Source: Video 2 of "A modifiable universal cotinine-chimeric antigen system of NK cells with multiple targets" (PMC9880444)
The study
The authors engineer the human natural killer line NK92 with a receptor that binds the small molecule cotinine (α-Cot-NK92). Cotinine-tagged conjugators, an anti-HER2 antibody (α-HER2-Cot) or an EGFR-binding affibody (ZEGFR-Cot), are meant to link these cells to tumour cells carrying HER2 or EGFR.

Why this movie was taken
It belongs to the cell-to-cell imaging of α-Cot-NK92 cells with AU565 human breast cancer cells (HER2+ EGFR+), done with or without a conjugator. Which condition this file shows is not stated. Cells sit on anti-CD44-coated glass under a fluorescence microscope. LysoSensor Green labels acidic compartments, including lytic granules, of NK cells; CellTrace Far Red labels AU565 cells (apparently shown blue); propidium iodide in the medium marks dead cells with leaky membranes (apparently red). The grey background looks like transmitted light. Single panel, 73 frames; frame interval and scale are not given. Co-cultures were scored at 2, 4 and 6 h.

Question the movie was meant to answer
How do the NK cells and tumour cells behave when they meet, and does either cell's state change over time?

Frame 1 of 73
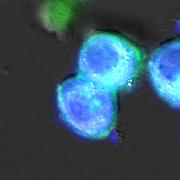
Two kinds of cell share this field: HER2+ EGFR+ AU565 tumour cells, identified by CellTrace, and an engineered NK92 killer cell, identified by LysoSensor. NK cells store perforin and granzymes in acidic granules. When a target engages enough activating receptors, an NK cell normally builds a synapse, draws its granules toward the contact and releases them there. Perforin then opens the target membrane and granzymes trigger death. Here the anti-cotinine receptor should be able to supply that engagement if a cotinine-tagged conjugator coats the tumour cell, but whether one is present in this file is not stated. The test is whether contact leads to membrane failure, which would let propidium iodide into the target.

At the start the tumour cells look alive. Two AU565 cells press together and a third lies close by; all have smooth outlines, the paired cells show clear nuclear areas, and none has taken up propidium iodide. They also carry LysoSensor signal around the nucleus, probably dye taken up by their own acidic organelles or spectral overlap, so that signal alone does not identify an NK cell. The likely NK cell, LysoSensor-bright without CellTrace, sits apart and out of focus, perhaps above the glass. A similar crescent along the upper tumour cell could be part of another NK cell, but no synapse can be claimed yet.

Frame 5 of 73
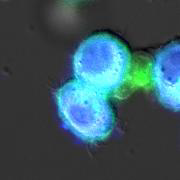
An NK92 cell is now probing the tumour cells directly, moving from contact to contact instead of settling on one. It first presses against the upper AU565 cell with its LysoSensor-rich compartments packed on the contact side. A LysoSensor-bright cell then lies at one side of the cleft between the paired cells with thin membrane sheets spread outward, next on the opposite side, and finally between the pair and the third tumour cell. This is probably one cell crawling through or over the cleft, but other NK cells come and go between frames, so its identity is not certain.

In NK cells, adhesion signalling is known to gather granules at the microtubule-organizing centre, which can then turn toward the target. The tight cluster fits that early step, but does not show granule release. No tumour cell has taken up propidium iodide, so these brief contacts have not visibly breached a membrane. The crescent I considered a possible NK cell largely persisted as the NK cell moved, so it is more likely tumour-cell edge.

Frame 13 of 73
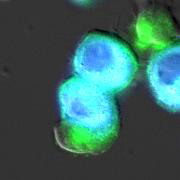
The NK92 cell keeps crawling over the AU565 pair without committing to one target. It leaves the gap beside the third tumour cell, rides over the upper cell's free surface, enters the cleft, and then appears beneath the lower cell, where it stays through the last two views. This smooth path supports one travelling cell, though its passage through the cleft is only partly visible. Its LysoSensor-rich cluster repeatedly lies near the tumour surface while thin membrane spreads outward, so the granules are probably kept near the contact even as adhesion is continually remade.

At the latest contact the NK cell broadens and cups the lower tumour cell, whose nuclear area looks smaller, perhaps from deformation or overlap. A second NK cell has arrived and rounded up against the third tumour cell. Where the first NK cell left the gap, a thin strand now links two AU565 cells, and the upper one tapers toward it, suggesting tension. No propidium iodide has entered, so no lethal breach is evident.

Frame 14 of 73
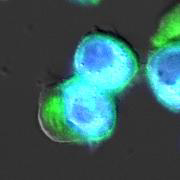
The NK92 cell has not arrested on the lower AU565 cell. It has slid from beneath that cell to its flank while staying pressed against it. This looks like continued crawling, in which adhesions form ahead and release behind, so the broad cupping I described earlier was probably not a committed synapse. Its LysoSensor-rich compartments still lie toward the tumour-facing side but now form a looser, elongated group, while a clear, smooth margin bulges away from the target. That shows sustained contact, not granule release.

With the NK cell gone from beneath it, the tumour cell's nuclear area looks somewhat larger and rounder, so the earlier shrinkage was probably overlap or reversible squeezing, not injury. The second NK cell has also moved, stretching along the third tumour cell and leaving a narrow tip that may be its trailing end. The faint bridge between the AU565 cells persists. No propidium iodide signal appears in any tumour cell, so both NK cells are still scanning without a visible breach.

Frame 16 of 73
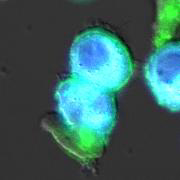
The NK92 cell has reversed its crawl, slipping back down the lower AU565 cell's flank to the underside it had just left. It first stretches along the flank with its LysoSensor-rich compartments shifting toward the underside, then regathers them into one compact cluster against the tumour cell, while a clear sheet of cell body extends away. This return shows that it remains attached to this target. Tight clustering fits granules gathering at the microtubule-organizing centre, but it could also reflect a migrating cell changing direction, so a synapse is still unproven.

The tumour cell is being reshaped: its freed flank bulges and its nuclear area looks paler and divided, probably through pulling, squeezing or a shift in focus. The pair has drawn slightly away from the third AU565 cell, leaving the bridge barely visible. The second NK cell now extends away from that third cell but stays anchored by a narrow, LysoSensor-rich foot. No propidium iodide entry is evident.

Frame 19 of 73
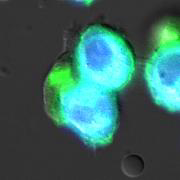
The NK92 cell has given up the lower AU565 cell's underside and moved into the notch where the two paired cells meet, so it can now touch both. It first flattened under the lower cell with thin sheets reaching around both sides, its LysoSensor-rich compartments spread toward its outer edge, away from the target. Within one frame it was up the flank, with those compartments packed at the notch and a darker region, probably its nucleus, behind them. Migrating lymphocytes usually carry granules behind the nucleus, so this arrangement could mean they are being drawn toward the new contact. Their repeated repositioning still argues against a stable synapse.

The lower tumour cell keeps two pale nuclear areas after the NK cell leaves, so squeezing alone is a weaker explanation; a lobed or double nucleus is possible. The bridge to the third cell remains, where the second NK cell has rounded up out of focus. No propidium iodide entry is visible.

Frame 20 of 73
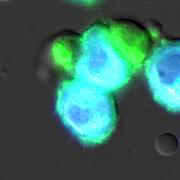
The upper AU565 cell is now held by NK92 cells on both sides. The second NK cell has probably crossed from the third tumour cell, since the rounded cell seen there is gone and a small LysoSensor-bright lobe still reaches back toward it, perhaps a trailing end not yet released. It spreads along the upper cell's flank, with LysoSensor-rich compartments lining the contact and a dimmer region, probably the nucleus, on the far side. That polarity would suit granule delivery, but a single view cannot show that the cell has arrested.

The first NK cell has climbed from the notch to the upper cell's opposite flank and rounded up, its acidic compartments only partly facing the target.

The upper tumour cell narrows between them and its nuclear area looks slimmer, most simply from squeezing or overlap. The freed lower cell rounds out yet keeps two pale areas, further weakening compression as their cause. No propidium iodide entry is visible, so membranes appear intact.

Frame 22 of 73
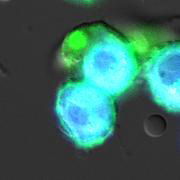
The two-sided hold on the upper AU565 cell was transient: the second NK92 cell has let go of its broad contact and sits out of focus in the gap toward the third tumour cell. Once it pulled back, the upper cell rounded out and its nuclear area widened, supporting reversible squeezing or overlap over injury.

The first NK92 cell slipped into the notch with its LysoSensor-rich compartments packed there, then climbed again and now wraps the upper cell's flank, apparently reaching over its top in a thin sheet. A narrow remnant still points back to the notch. The acidic compartments are now mostly one compact, round mass, with a few scattered near the notch side. Convergence on the microtubule-organizing centre could explain this, but the mass lies away from the tumour surface, so clustering has occurred without clear polarization toward the target.

No propidium iodide has entered any tumour cell, so these renewed contacts still show scanning, not a visible lethal hit.

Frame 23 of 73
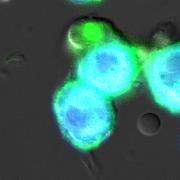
The first NK92 cell is still crawling, now from the upper AU565 cell's flank onto its top, and it has pulled in the remnant that pointed back to the notch. Its LysoSensor-rich mass travels with it, still compact and round, and now sits just above the tumour surface. Acidic granules held together at the microtubule-organizing centre could move this way, though one large acidic vacuole or out-of-focus blur could look similar. The rest of the cell bulges to the far side as a clear, rounded lobe, probably cell body or a contracting rear. The mass lies closer to the target, but one view cannot separate granule polarization from passive carriage.

The second NK92 cell has largely left the gap: a faint, out-of-focus body now lies by the third tumour cell, and a narrow LysoSensor-positive link remains between the two AU565 cells, perhaps its stretched tail. The upper tumour cell rounds where the sheet had covered it and excludes propidium iodide, so no membrane breach is evident.

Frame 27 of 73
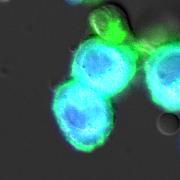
The first NK92 cell has turned its acidic compartments toward the upper AU565 cell, its clearest polarization yet. As it crawls over the top toward the third tumour cell, the LysoSensor-rich mass shifts step by step from mid-cell to the tumour-facing side, while a clear lobe with a paler oval, probably the nucleus, swings away from the target. The mass also loses its round outline and broadens against the contact, so a single large vacuole, which I allowed earlier, is less likely than many clustered compartments. Granules carried by a microtubule-organizing centre turning toward the target would produce this order. However, the cell is still travelling, so a stable synapse or granule release is not shown.

The second NK92 cell remains blurred near the third tumour cell, with LysoSensor-positive strands across the gap that are probably its stretched processes.

The upper tumour cell's nuclear area widens as the NK cell moves off its flank, again fitting released squeezing or overlap. No propidium iodide entry is visible.

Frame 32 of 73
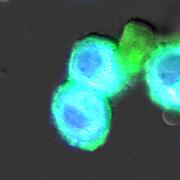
The first NK92 cell keeps its acidic compartments facing the upper AU565 cell as it slides off the top and down that cell's flank, its longest polarized contact so far. The LysoSensor-rich mass first spreads as a band against the tumour surface, while the dimmer cell body, probably holding the nucleus, stays on the outer side. The mass then narrows and pushes into the gap toward the third tumour cell. Crawling lymphocytes usually carry these granules at the rear, so their leading position favours capture toward a target over passive carriage. Yet the contact keeps shifting, and the cell may now be touching both tumour cells, so it has not committed to one.

The upper tumour cell's nuclear area narrows under the band and widens again as the mass moves on, another reversible deformation. The lower cell now shows one clear nuclear area, weakening my suggestion of a double nucleus. No propidium iodide entry is visible, so polarization has not yet led to a detectable breach.

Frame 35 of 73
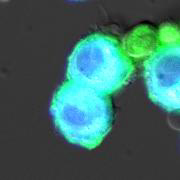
The first NK92 cell has given up its push into the gap and rounded into a ball, still touching the upper AU565 cell and apparently the third. It first narrows its gap-facing part to a thin tail, then pulls the tail in, leaving a smooth base; cortical contraction after adhesions let go would probably do this. Its LysoSensor-rich mass stays near that base, then becomes a faint arc in a more evenly stained cell. The acidic compartments have probably dispersed or rotated out of focus. Granule release could also thin the mass, but nothing here shows it. My case for target-driven polarization is therefore weaker, since the arrangement did not last.

The second NK92 cell gathers into a brighter, rounder body on top of the third tumour cell, beside the first.

With the gap cleared, the upper tumour cell tapers toward the third, consistent with the earlier tension across their bridge. Fine membrane folds or fibres flicker above it, of uncertain origin. No tumour cell admits propidium iodide.

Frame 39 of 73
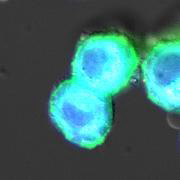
The NK92 cells lose their hold in the gap but do not clearly leave the tumour cells. The first cell's ball flattens to a LysoSensor-bright wedge between the upper and third AU565 cells, while the second narrows and extends upward out of focus. Their signals blur together over the gap and then seem to part: one haze settles along the third cell's upper edge, and a separate blurred body lies over the top of the upper cell. I cannot tell which NK cell took which place. The earlier rounding probably marked adhesions letting go and the cortex contracting before the cells climbed above the focal plane, so the fading signal is not evidence of granule release.

The upper tumour cell moves toward the third until their edges nearly meet. With the NK cells no longer wedged between them, tension along the bridge or tumour-cell adhesion could draw them together. Bright beads beside the bridge may be membrane remnants or retraction fibres, but their source is unclear. Propidium iodide stays out of all three tumour cells; delayed death remains possible.

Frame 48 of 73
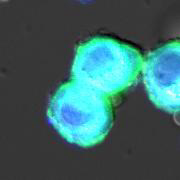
An NK92 cell probably still rides on the upper AU565 cell as this interval opens. A blurred body with LysoSensor haze sits over that cell's top, and its out-of-focus edge shifts toward the opposite flank before it is lost near frame 44; the haze beside the third cell fades over the same frames. Contact above the focal plane may therefore have lasted longer than the focused views suggest, and for the next few frames no NK cell can be identified.

The AU565 cells meanwhile close up on one another. The upper cell's tip nears the third cell, parts slightly, then touches it and stays joined as its flank stretches into a taper. Renewed adhesion plus actomyosin tension would probably do this; the brief separation argues against steady pulling by the old bridge alone. The upper cell's LysoSensor-rich, CellTrace-poor rim persists at this junction after the NK cell has gone from view, supporting my view that such crescents are tumour-cell edge.

A small rounded body with faint LysoSensor signal finally appears in the notch between the paired cells. It could be a tumour-cell bleb, a fragment or the edge of an arriving NK cell. A CellTrace-rich speck also sits at the lower cell's margin. With nuclear areas preserved and propidium iodide still excluded, neither is evidence of death.

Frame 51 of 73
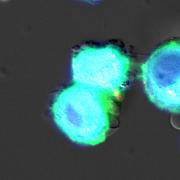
The paired AU565 cells are now changing state: both contract, and the upper one shows the first clear signs of injury. Its nuclear area fades within two frames, then its outline shrinks and squares off, leaving small bleb-like bodies and fibres along the old edge. Its taper to the third cell gives way, with only thin strands left. The lower cell follows more slowly, its nuclear area narrowing; the third barely changes. Strong cortical contraction and failing adhesion would do this, as in early apoptosis. Mitotic rounding could also hide a nucleus, but fits poorly with the dye signal.

A weak propidium iodide signal begins to spread through the upper cell as it contracts, and through the lower one a frame later, without picking out either nucleus; the third cell gains none. Shrinkage crowds the other dyes, so spectral overlap may add to it, but slow leakage is likely. Low, cytosolic uptake of this dye has been reported in cells given sublytic perforin (PMC3171411), so a recent NK92 hit is possible, not shown.

In the notch, LysoSensor-rich, CellTrace-poor material spreads and then draws in against the lower cell, among rounded vesicle-like outlines. It may be an NK cell touching both tumour cells, or blebbing tumour edge. A small propidium iodide-bright spot at its outer margin is probably a leaky fragment or bleb.

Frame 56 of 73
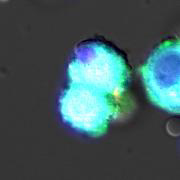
The lower AU565 cell now follows the upper one into collapse. Its nuclear area vanishes within two frames as it contracts into a compact ball with a rough edge, and together the pair loses about a fifth of its area since frame 48, while the third cell keeps its nucleus and shape. Similar, staggered changes in two neighbours make local injury likelier than mitotic rounding. Caspase-driven actomyosin contraction, as in apoptosis, could cause this, though thickening of a rounded cell can also mask its nucleus.

Propidium iodide signal climbs steadily through both contracted bodies, the upper ahead of the lower, while the third cell's stays level. That fits membranes leaking slowly rather than bursting, although overlap from bright, crowded dyes may inflate it.

A round, LysoSensor-bright, CellTrace-poor body then appears in the notch and settles as a dimmer mass against the pair. It is probably an NK92 cell, so I now favour that over blebbing for the notch material. The brighter propidium iodide spot persists at this interface, suggesting a small leaky fragment there.

Last, a rounded, LysoSensor-poor body with CellTrace but little propidium iodide emerges at the upper cell's free edge. A ballooning bleb from a weakened cortex fits, but a fragment is possible.

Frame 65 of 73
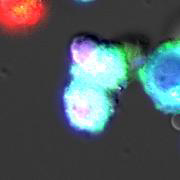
Both contracted AU565 cells go on losing membrane integrity, which makes mitotic rounding an unlikely explanation. Propidium iodide signal keeps rising through both bodies, while the upper cell's rounded outgrowth starts almost free of it and fills later. That outgrowth stays attached and changes shape, dividing into lobes and rounding again, so it is a ballooning bleb, not a drifting fragment. Dye entering the damaged body and then spreading or binding in the bleb would give this order. In the lower cell the signal becomes strongest in a patch that is losing its LysoSensor signal, probably the nucleus, where the dye brightens on DNA.

The gradual filling after collapse fits apoptosis progressing to secondary necrosis better than sudden lysis. Because a weak signal began with the contraction itself, early perforin leakage could also have contributed. The third cell keeps its nucleus and excludes the dye.

The probable NK92 cell leaves the notch early, and the bright propidium iodide spot fades with it, so that spot may have been debris on the NK cell. A LysoSensor-bright body, probably an NK cell, later appears between the upper and third cells. A strongly propidium iodide-positive dead cell of uncertain type also enters the field and lodges nearby, probably by drifting.

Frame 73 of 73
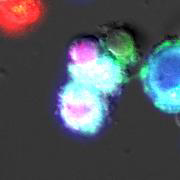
Both contracted AU565 cells are now at a late stage of death, consistent with secondary necrosis after an apoptosis-like collapse. Propidium iodide signal is already near the display's ceiling in the lower cell and rises only modestly in the upper cell's ballooned bleb. The visible change comes largely from falling LysoSensor signal, most strongly in the bleb: acidic compartments may be losing their proton gradient or their contents. The third cell dims too, so fading dye probably contributes. As that signal falls, the lower cell's propidium iodide patch stands out as a band, probably its condensed nucleus; the bleb may hold RNA or displaced nuclear material.

The LysoSensor-bright body between the upper and third cells spreads briefly over the upper cell and fades from focus. A rounded, CellTrace-poor body then comes into focus there, with LysoSensor signal mainly toward the tumour cell. This is probably an NK92 cell settling on a dying target, too late to have started this death; a second bleb is possible, since the upper cell shrinks there.

The third cell still excludes the dye and keeps its nucleus and bridge. The two deaths followed NK contact, but without a visible lethal hit or known conjugator, causation remains unproven.

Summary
NK cells kill by adhering to a target, gathering perforin- and granzyme-containing granules and delivering them at the contact. Here, NK92 cells crawl over AU565 tumour cells in repeated, shifting contacts (frames 2–35). Their LysoSensor-rich compartments cluster and at times face a target, most clearly in frames 27–32, but no stable synapse or granule release is seen. The upper tumour cell deforms reversibly under them and excludes propidium iodide. The NK cells then climb out of focus; one probably stays over the upper cell until about frame 44.

From about frame 49 the upper cell, then the lower, contracts and loses its visible nuclear area, just as LysoSensor-rich material, probably an NK cell, appears in the notch between them. Weak propidium iodide signal probably begins with the contraction (frames 50–51) and climbs gradually in both cells to the end, reaching the upper cell's bleb only after its body. Apoptosis-like collapse with slow leakage, passing into secondary necrosis, fits this better than sudden lysis. The third cell keeps its nucleus and excludes the dye.

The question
The movie answers this partly. It shows clearly that NK92 cells meet tumour cells through mobile, repeated contacts, with acidic compartments that rearrange but do not stay polarized. It also shows two of three tumour cells changing from intact (frame 48) to contracted (frames 51–56) and strongly propidium iodide-positive (frames 65–73). If the 73 frames span the six-hour co-culture, which is not stated, each step is about five minutes and each collapse took some 10–20 minutes.

It does not show that NK cells caused this. No granule release is visible, the identity of the notch material is uncertain until about frame 54, and the weakest dye signal could include overlap from crowded dyes. The conjugator condition is unknown and there is no NK-free control, so receptor-directed killing cannot be judged. In a companion file (Video 1, condition also unstated), NK cells touch a tumour cell repeatedly without visible death, so contact alone need not kill.

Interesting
1. The two touching AU565 cells die in sequence while the third survives, although NK cells contacted it too. A hit delivered in the notch both dying cells share, accumulated sublethal hits, unequal resistance or death signals between neighbours could explain this. In cytotoxic T cells, serial sublethal hits do add up to kill tumour cells (PMC8410835). The pattern is clear, the cause a guess. Counting NK contacts per cell with a granzyme B or caspase reporter, and blocking perforin or death receptors, would test it.

2. The tumour cells' own LysoSensor signal rises about 1.5-fold in the surviving cell from frame 1 to about frame 25, then partly declines. A tumour cell in Video 1 shows a similar rise and never takes up propidium iodide, so slow dye uptake is the likeliest reason and the rise is probably not a sign of coming death. AU565 cells imaged alone with LysoSensor, plus a galectin-3 reporter for lysosome damage, would settle it.

3. The NK cell's acidic cluster turns toward the tumour cell while the cell still crawls (frames 27–32). This could be a moving synapse; I am moderately sure of the orientation, not of its function. Labelled centrosomes, a CD107a or pHluorin release reporter and faster 3D imaging, with and without conjugator, would test it.

